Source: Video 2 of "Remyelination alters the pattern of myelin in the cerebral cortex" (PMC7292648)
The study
The authors use repeated two-photon imaging through a chronic cranial window over the somatosensory cortex of living, anaesthetised adult mice to follow individual oligodendrocytes and their myelin sheaths over weeks, in mice fed either control chow or chow containing cuprizone, a copper chelator that kills oligodendrocytes.

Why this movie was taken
It is the control (sham) case, a mouse fed the milled chow without cuprizone. The mouse is Mobp-EGFP: oligodendrocytes express EGFP (shown in white), which fills cell bodies, cytoplasmic processes and myelin sheaths. Single panel; the same upper-cortex region is shown at each session as a maximum intensity projection (about 156 x 156 x 84 µm according to the matching figure). The time point is printed at top left, from "Baseline" to "9 weeks sham"; there are about 9 distinct images, each held for many frames, so changes between them span days to weeks. Scale bar 25 µm.

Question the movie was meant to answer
Over weeks on a control diet, what happens to the EGFP-labelled cells in this region, and does their number or arrangement change?

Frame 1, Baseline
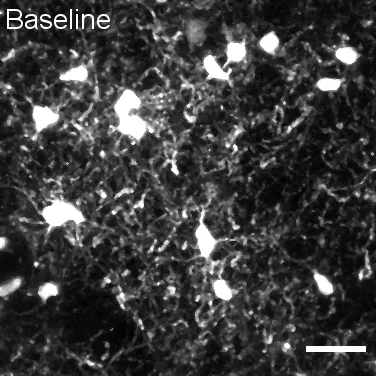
Mature oligodendrocytes in this patch of upper somatosensory cortex are maintaining a sparse, patchy myelin network around local axons. Each cell sends thin cytoplasmic processes from its soma to many separate sheaths, which in general speed conduction and support the axon metabolically. Mobp-EGFP fills all three compartments: about 17 intensely labelled somata, including touching pairs and a few cut off at the edge, one much dimmer soft-edged body above the upper cells, fine processes radiating from several somata and most densely from the left-hand touching pair, and a dense mesh of short tubular segments that are probably internodes, many crossing the projected depth. Axons, neurons and oligodendrocyte precursors carry no label, so the unlabelled gaps are not empty tissue; the large one beside the lower cells may be sparsely myelinated or shadowed by an overlying vessel.

From other work, adult cortical oligodendrocytes are very long-lived: in mouse motor cortex essentially none were lost over about six to eight months [PMC5643547], while precursors keep differentiating and slowly add new ones. A new labelled soma would therefore report differentiation into a myelinating cell, and a lost one would suggest death. Without cuprizone, this mouse shows what normal turnover, and repeated imaging itself, do to the population. The cells look healthy, with compact somata, intact processes and no obvious field of debris, though one image cannot show which are old or newly formed; the dim body could be a cell just starting to express Mobp or one at the limit of the imaged depth.

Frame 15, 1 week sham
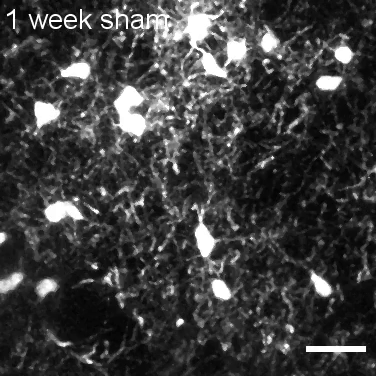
The population has most likely gained one oligodendrocyte and lost none. Above the upper touching cells, where baseline held only the dim, soft-edged body, there is now an intensely EGFP-filled soma with thick processes radiating into a denser surrounding mesh. The likely reading is a precursor-derived cell, already weakly expressing at baseline, that raised Mobp-driven expression as it matured and extended processes toward axons. In other work the premyelinating stage lasts only about two days [PMC8335399], so one week is enough. An older cell brought further into the imaged depth could look similar, and which fibres belong to it cannot be resolved here.

The other baseline somata remain in matching positions, including the touching pairs, as expected of long-lived cells without cuprizone. The left-hand touching pair has changed most: its labelled area is about a third smaller, and most of the processes that radiated from it at baseline no longer stand out, while the mesh beside it has dimmed only slightly. One of the pair may have been a young cell that is now becoming compact, but a small change in depth could do the same. One cell beside the unlabelled gap looks slightly dimmer and its neighbour does not, so nothing here points to injury.

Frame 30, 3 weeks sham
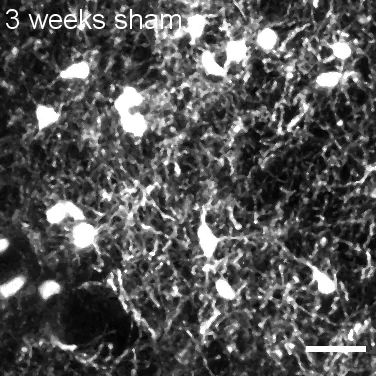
The population gains another oligodendrocyte and again loses none. A round, intensely EGFP-filled soma now lies against the left-hand touching pair, where one week showed no labelled cell body, and sends short processes into a denser mesh. The likeliest source is a local precursor that stayed unlabelled until it differentiated and switched on Mobp; two weeks is ample for that. An existing cell shifting into the imaged depth is less likely, because its neighbours keep their places.

The oligodendrocyte added by one week survives, but its soma looks smaller and its thick processes are no longer evident. This is probably maturation, as cytoplasm thins once sheaths form, though depth could contribute. The fragments bordering the unlabelled gap now form a nearly continuous strand, possibly from added or extended sheaths. However, the mesh is brighter almost everywhere, so signal recovery may explain part of this. Both cells on the other side of the gap have also brightened, including the one that had dimmed, which supports an optical explanation for that change over injury. The left-hand pair does not regain its baseline halo of processes, even in this brighter session.

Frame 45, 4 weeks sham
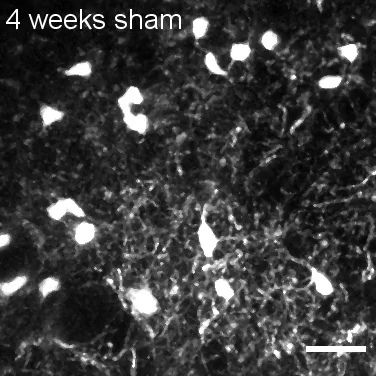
A third oligodendrocyte has probably joined the population, again with no loss. A large, intensely EGFP-filled soma now sits against the myelinated strand bordering the unlabelled gap, where three weeks showed only fibres. Its blurred outline and short surrounding processes fit a precursor-derived cell that recently switched on Mobp and is still cytoplasm-rich, though the blur could partly be optical. The strand was visible before this soma, so other oligodendrocytes probably made it, unless the soma previously lay outside the imaged depth.

The cell added by three weeks persists beside its touching neighbours, as do the other labelled somata. Its processes are now hard to see, but the mesh has dimmed widely, especially in the upper left, while the cells there survive, so reduced signal is likelier than demyelination. Many established somata also look smaller as the signal falls, which weakens the earlier reading of a smaller soma as maturation.

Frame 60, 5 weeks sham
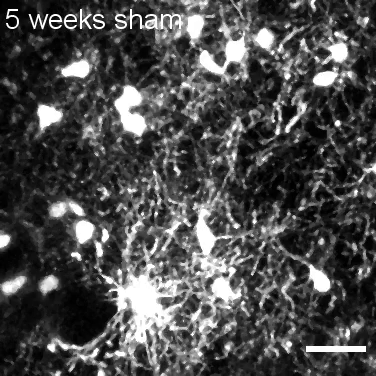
The oligodendrocyte first seen beside the unlabelled gap at 4 weeks is probably building its arbor, and the count holds with every soma from then still in place. From a blurred body with short projections, it now radiates well over a dozen EGFP-rich processes, reaching some 18 µm or more toward surrounding fibres and along the gap's margin. This fits a newly differentiated cell at its most cytoplasm-rich, contacting many axons and starting to ensheathe them, though processes and sheaths cannot be separated here. Short, intense segments newly lie between it and the touching cells to its upper left, possibly its outer sheaths.

The upper mesh has regained brightness, but mesh away from this cell in the lower half is unchanged or dimmer, so general signal recovery does not explain the arbor; saturation still exaggerates the soma. The left-hand touching pair and the two cells across the gap have dimmed together with the mesh on that side, while keeping their shapes, so that part of the tissue probably sits at a slightly different depth in the imaged slab, and this is not evidence of injury.

The border strand was already present before this soma appeared, so only its newly intense parts are likely to belong to this cell.

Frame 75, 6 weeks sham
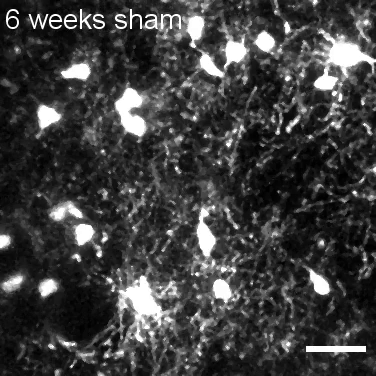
A fourth oligodendrocyte has possibly joined the population, with no clear loss. In the upper-right pair, where a small round soma sat at 5 weeks, there is now an EGFP-filled body about three times as large, roughly 110 rather than 40 µm², with thick, tapering processes. It covers the old soma's place and bulges mainly to one side of it, its centre lying only about 2 µm away. A newly differentiated cell overlapping the older one in the projection would explain the size and the sudden arbor, which resembles the one the gap-side cell showed last week. The older cell raising its own expression or enlarging is also possible, since only one outline is visible; its close neighbour keeps its size, so a general rise in signal is not the cause. Short intense segments newly lie below the pair, possibly early sheaths of this cell.

The cell beside the unlabelled gap keeps its position while its soma becomes more compact and its arbor dimmer. That fits early maturation, as cytoplasm thins, but the lower mesh has dimmed widely too, so loss of processes is unproven. Other somata hold their places. Additions continue to arrive one at a time, consistent with slow adult oligodendrogenesis.

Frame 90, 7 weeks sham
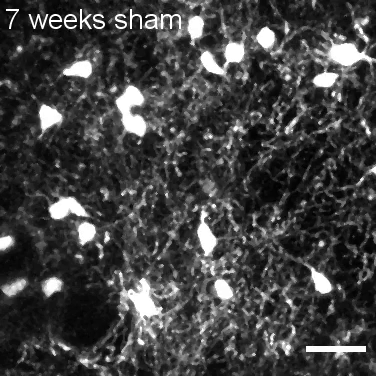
The population holds steady this week, with no clear addition or loss, while its two newest labelled bodies keep their arbors. The cell beside the unlabelled gap keeps its place with a slimmer soma and a somewhat dimmer halo close to it, yet many fine processes still radiate from it and run along the gap's margin. The enlarged body in the upper-right pair has shrunk by about a quarter and is dimmer just around its soma, but it retains its thick process and most of the fine ones. Because the mesh elsewhere has brightened, a general signal drop cannot explain this slimming. It fits gradual maturation, with cytoplasm leaving the soma and proximal processes, but withdrawal of processes is not evident yet, and a depth shift remains possible.

The short segments below the upper-right pair are still present, so they last at least a week, which fits early sheaths better than brief exploratory processes.

The touching pair above the gap has brightened again without changing shape, along with the mesh on that side, so its earlier dimming was probably optical. These cells show the survival expected without cuprizone.

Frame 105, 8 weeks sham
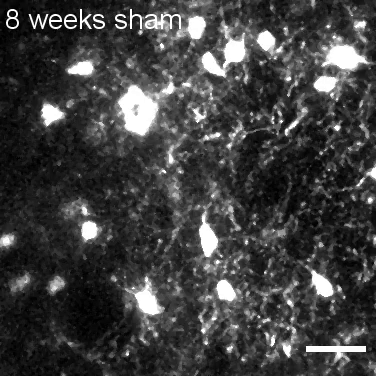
A fifth oligodendrocyte may have joined the population, this time against the upper-left touching cells. EGFP-filled cytoplasm now closes the notch on their right side and bulges beyond it, leaving only a small dim centre and enlarging the labelled body by about half, while nearby somata look slightly smaller. The likeliest source is a precursor that differentiated there within the week. Intense short segments newly lie to its right, with a faint hazy strand leading toward the nearest, and another stands out below, so they may be this cell's first processes or sheaths. Swelling or raised expression in the older pair could look similar.

The touching pair above the unlabelled gap has faded to a faint haze with one small bright spot. Loss of these cells is possible, but they dimmed and recovered before, and the cells beside the gap and the mesh on that side have faded too, so poorer signal or a depth shift is likelier. Their close neighbour stays intense, so this needs the next session to settle.

The addition beside the gap has now lost most of its visible arbor: about four processes can be made out 12 µm from its centre, against about eleven a week ago. The mesh on the side away from the gap is not dimmer, so this is more than a general signal drop and fits maturation, by withdrawal of surplus processes or by loss of EGFP-rich cytoplasm from them.

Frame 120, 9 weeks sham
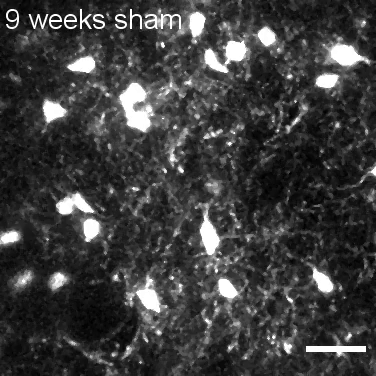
The established oligodendrocytes survive to the end, but the fifth addition proposed last week is not sustained. The EGFP-filled cytoplasm that closed the notch beside the upper-left touching cells has gone, leaving their C-shaped outline with a small bright remnant at its open side. The intense segments to the right have mostly faded, while the one below remains. Either a newly differentiated cell failed to survive, as many do soon after differentiation in other work on the adult brain [PMC8335399], or the neighbours were briefly swollen or brighter; last week's addition should be treated as unproven.

The pair above the unlabelled gap is intense again in its former positions, so its fading was not death. Fibres along the gap's lower margin are also clearer, suggesting that signal or depth recovered there.

The cell added beside the gap persists with a compact soma and few visible processes. The enlarged upper-right body is smaller than last week, with fewer processes, but still about twice the size of the soma first seen there, so an overlapping added cell remains plausible. Over nine weeks without cuprizone, the arrangement is therefore largely preserved, with three probable lasting additions, a possible fourth, and no convincing loss of an established cell, consistent with slow adult oligodendrogenesis adding to a long-lived population.

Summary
Mature cortical oligodendrocytes keep a patchy myelin network in place: each soma sends processes to several sheaths, which in general speed conduction and support axons. From about 17 intensely EGFP-filled cells at baseline, this population kept its established members while probably adding new ones singly. A dim body at the top edge at baseline became an intense, process-bearing cell by 1 week. A second cell appeared beside the left-hand touching pair by 3 weeks. A third appeared beside the unlabelled gap at 4 weeks, carried a dense arbor at 5 weeks that was still visible at 7, and had few visible processes by 8 to 9 weeks. These are probably precursor-derived cells switching on Mobp as they mature. A fourth addition (upper right, 6 weeks) is less certain: one body covers the old cell's position. It suddenly tripled in area with a new arbor and is still about twice the original size at 9 weeks, which fits an overlapping new cell, but the older cell may simply have enlarged. A possible fifth, at 8 weeks, was not sustained. The sheath mesh brightened and dimmed unevenly between sessions, probably mostly for optical reasons such as depth, and is less sharp in places at 9 weeks, so sheath gain or loss cannot be judged.

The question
Without cuprizone, the labelled cells persist in a stable arrangement and their number rises modestly, by three probable additions plus one uncertain, roughly a fifth over nine weeks. Baseline against 3, 5 and 9 weeks shows this best: the same somata keep their relative positions, and the new ones remain to the end. The left-hand pair nearly vanishes at 8 weeks and is intense again at 9, so one dim session is not death. Two cells beside the gap are faint and blurred at 9 weeks but still present. The movie answers clearly on survival and arrangement. It answers only partly on number, because a projection can hide overlapping cells, cells can drift into the imaged depth, and precursors are unlabelled. One region in one mouse cannot give a rate.

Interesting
1. The cell beside the gap carries a dense radial arbor at 5 weeks, keeps much of it to 7, and shows few processes at 8 and 9. It may withdraw processes that do not stabilise on axons, or keep them while EGFP-rich cytoplasm drains from them. In the same study's cuprizone movie, a new cell also keeps a dense arbor for one to two weeks and is compact by the third week of recovery, with thin sheaths still around it. I am fairly confident of the thinning, less so of pruning. Imaging every day or two in full stacks, with labelled axons, would test it.

2. The 3-week cell lies against an existing pair, and the gap-side cell lies where a vessel may run. New cells may favour such niches, or their precursors may simply have been there. Confidence is low with so few cells. Labelling vessels and precursors and comparing positions with randomised ones across many mice would test it.

3. EGFP fills the notch of the upper-left touching cells at 8 weeks, enlarging the labelled body by about half, and is largely gone at 9, leaving a small bright remnant. This could be a short-lived new oligodendrocyte, since many newly differentiated cells die early [PMC8335399], or swelling or brightening of its neighbours. Confidence is low. Single-plane review, daily imaging and a precursor lineage label would separate these.

